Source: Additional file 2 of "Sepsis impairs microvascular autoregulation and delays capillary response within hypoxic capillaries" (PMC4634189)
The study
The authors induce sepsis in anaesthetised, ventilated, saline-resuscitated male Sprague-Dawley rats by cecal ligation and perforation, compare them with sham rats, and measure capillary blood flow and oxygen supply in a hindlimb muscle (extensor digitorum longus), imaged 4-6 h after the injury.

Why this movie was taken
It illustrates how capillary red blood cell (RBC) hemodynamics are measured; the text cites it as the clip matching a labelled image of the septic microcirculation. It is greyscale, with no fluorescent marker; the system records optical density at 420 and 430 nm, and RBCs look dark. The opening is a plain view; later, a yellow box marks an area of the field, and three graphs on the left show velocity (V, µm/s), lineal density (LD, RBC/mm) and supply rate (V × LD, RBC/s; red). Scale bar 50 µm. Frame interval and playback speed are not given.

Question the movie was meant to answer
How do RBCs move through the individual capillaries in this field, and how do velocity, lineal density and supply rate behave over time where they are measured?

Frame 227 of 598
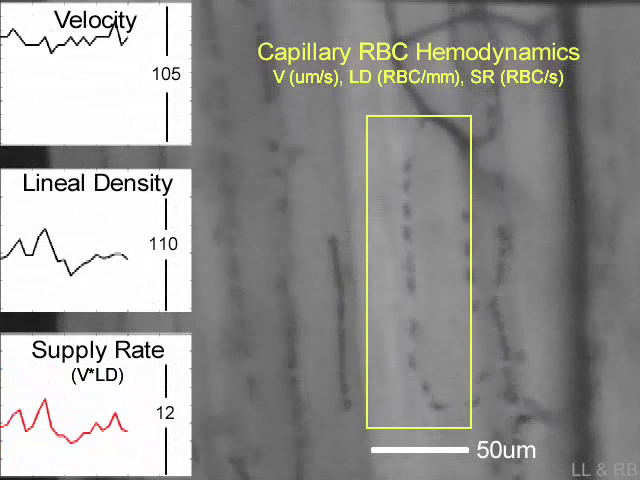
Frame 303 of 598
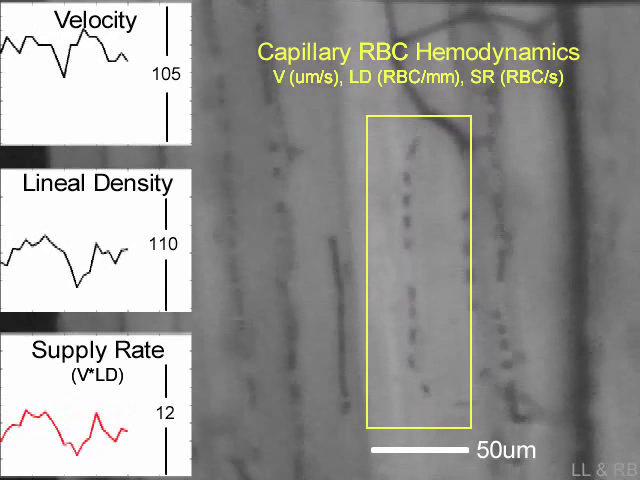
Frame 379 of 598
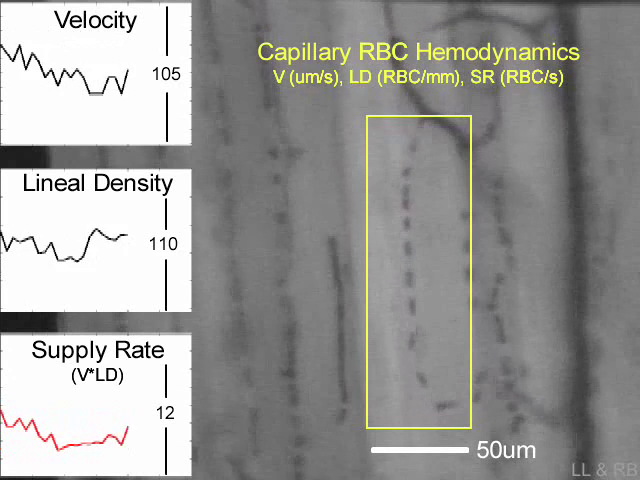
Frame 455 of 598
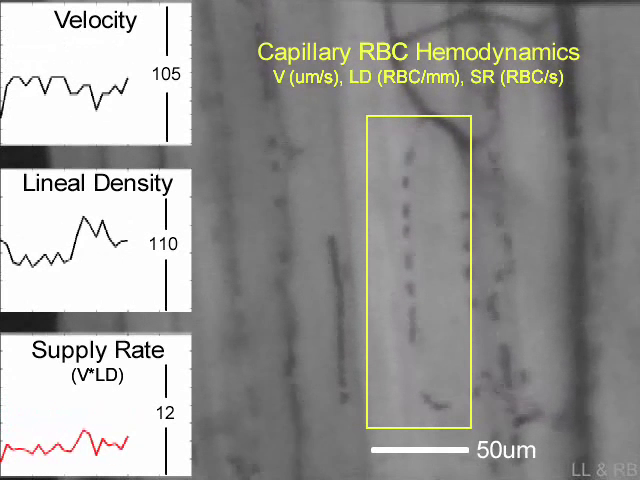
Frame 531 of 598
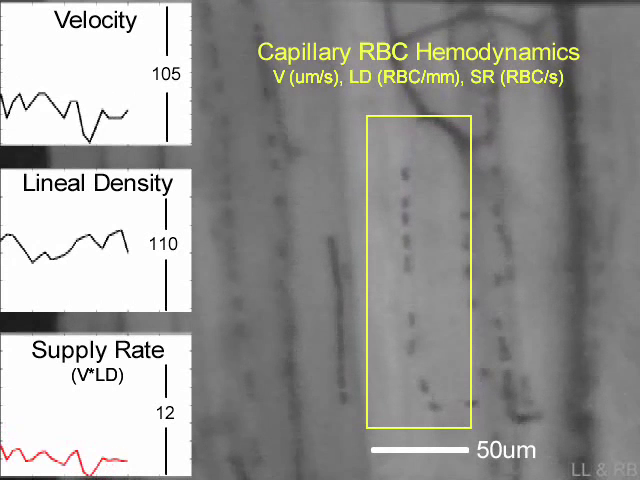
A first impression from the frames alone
Cells at the tip of a stopped column slide out and return as a nearby capillary halts and restarts. Seen and recorded in the notes: the column body stays fixed, but its tip cells drift out by nearly 20 µm (from about 365), round a bend, and return within a few frames. The capillary beyond nearly halts at about 363 and flows again at about 413. Established: red cells in a plasma-filled tube move only if fluid around them moves. Inference: the column is blocked or pressure-balanced along its body but hydraulically open at its lower end, so its tip acts as a local pressure gauge. A stopped capillary is therefore not necessarily sealed at both ends, which matters when stopped-flow capillaries are counted as one class.

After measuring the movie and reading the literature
Stopped blood columns move when neighbouring capillary stalls
In one field of one septic rat's muscle, red cells at the ends of three capillaries with no through-flow slid outward by about 10 to 30 micrometres when a neighbouring capillary almost stopped, and moved back once it restarted, so these columns still respond to what happens next door.

What could not be tested comes first. The vessel joins are not resolved in depth, no pressure was measured, nothing was blocked on purpose, and there is no independent second movie: Additional file 3 is the same recording. This is one field in one septic rat.

The first reader reported that cells at the lower end of a stopped column slide out and return as a nearby capillary halts and restarts. That is there. The tip of column B leaves at frame 365-366, travels 20.7 µm round a bend by frame 413 and is back by 421, about 0.27 s later. The capillary to its left slows from about 116 µm/s to a creep, and restarts at about 413. Timing agrees by eye within about 1-3 frames; a lag correlation was not sharp. 'Column body fixed' needs narrowing: the top moves 1 px or less, but the next part reaches 3.5 px.

The same capillary also slowed at frames 45-64. Counting three columns over two slowdowns, 5 of 6 column-episodes show outward motion: A and the far-left column both times, B only in the second. For A and far-left, these excursions exceed every outward change found in unaffected windows; the top of B, the control, stays still.

The likeliest explanation is hydraulic: the columns carry no through-flow but communicate with the stalling capillary or its feed, so end cells follow pressure there. That is inference. A shared feed without a direct join would look much the same. The boxed capillary did not slow in the first episode, but it dipped from about 7 to 4.5 px/frame at 384-395 in the second, so a wider pressure change is not excluded. Outward motion suggests pressure fell and the cause lay upstream, but B's late surge while its neighbour already crept faster goes against a single upstream plug; I put upstream at even odds. 'Pressure gauge' is too strong, since B missed one of two events and drifted.

The authors' Fig. S2 labels A and B as 'stop flow'. Figs 2, 3, 7, S1 and Additional file 4 carry no cell positions, and the text does not mention the motion. The nearest known work I opened is the Landis method, where red cells mark fluid movement in a deliberately blocked capillary. What is left as new is a spontaneous case in three columns. Whether sepsis matters, and how common it is, cannot be told from it. The decisive test is to block the neighbour upstream, then downstream, and compare the direction.

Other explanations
1. Shared feed outside the field, no direct join. Predicts synchrony, and possibly slowing elsewhere. For: far-left has no visible join; the boxed capillary's median falls from 7-7.8 px/frame (345-384) to 4.5 in 384-395, then 7.5. Against: that dip starts about 20 frames after the stall and ends before the restart, and the boxed capillary does not slow at 43-67 (median 11.5). About 0.25.
2. Downstream plug as the cause of the stall. Predicts end cells pushed in if pressure at the join rises; they moved out in 5 of 6 column-episodes. Not excluded, since joins and column far ends are unseen and B's late surge does not fit a single upstream plug. About 0.25.
3. Chance timing. Predicts similar excursions at other times; none as large and outward in 75-78 overlapping windows per column. But only two events exist. About 0.05.
4. Tissue motion, focus or encoding. Background registration 0.05 px, top of B still. The second file shares the recording, so it tests re-encoding only. About 0.01.
5. Tip cells in another vessel at another depth. The end cell leaves and rejoins B along one continuous path. About 0.04.
6. Wall compliance, filtration or plasma leak past the packed cells may supply the displaced fluid. This complements the explanation; untested.

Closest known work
Nearest opened: PMC4425974, modified Landis technique in cannulated frog capillaries. Same: red cells in a blocked capillary mark fluid movement; a 'balance pressure' is where they stop. Differs: deliberate occlusion and controlled pressure, used for wall filtration. Left as new: spontaneous motion of end cells in three stopped columns during a neighbour's stall, in one septic field.
PMC7064932 (opened): same rat muscle; reversals count as intermittent, stopped means stationary for 30 s. Differs: no neighbour-linked end motion in the passages read.
PMC5747476 (opened): pressure feedback between zebrafish vessels when red cells occlude one. Differs: flowing vessels.
PMC8087980 (opened): non-flowing means impeded or stopped for at least 10 s; no end motion in the passages read.
PMC4634189 (source, opened): the same columns labelled stopped; motion not described.
PMC9270315 (title and abstract only): redundant connecting vessel and oscillations in a model.
The searches match titles and abstracts only, so a remark inside an older full text could be missed.

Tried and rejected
Against my reading: B did not respond to the first slowdown; B surged out while the middle capillary sped up; the boxed capillary dipped at 384-395; lag correlation gave no sharp peak (0.58 at +2). Two brief automatic slow runs (422-424, 497-501) were not counted: the first follows the restart where matching is poor, the second coincides with a wide plasma gap in the kymograph; if real, 497-501 had no B response. Only 438 of 593 frames gave a usable middle-capillary speed, so other short slowdowns could be missed.
Rejected: the first edge tracker jumped to the path end; dark-spot tracking of the far-left column was unstable, so its earlier 60 px figure is replaced by 51.5 px; one inner tracker of A locked onto an overlay line. Restart speed is not quoted: matching falls to 0.35-0.74. Below about s=150 the middle path carries oppositely moving streaks, so another vessel overlaps.

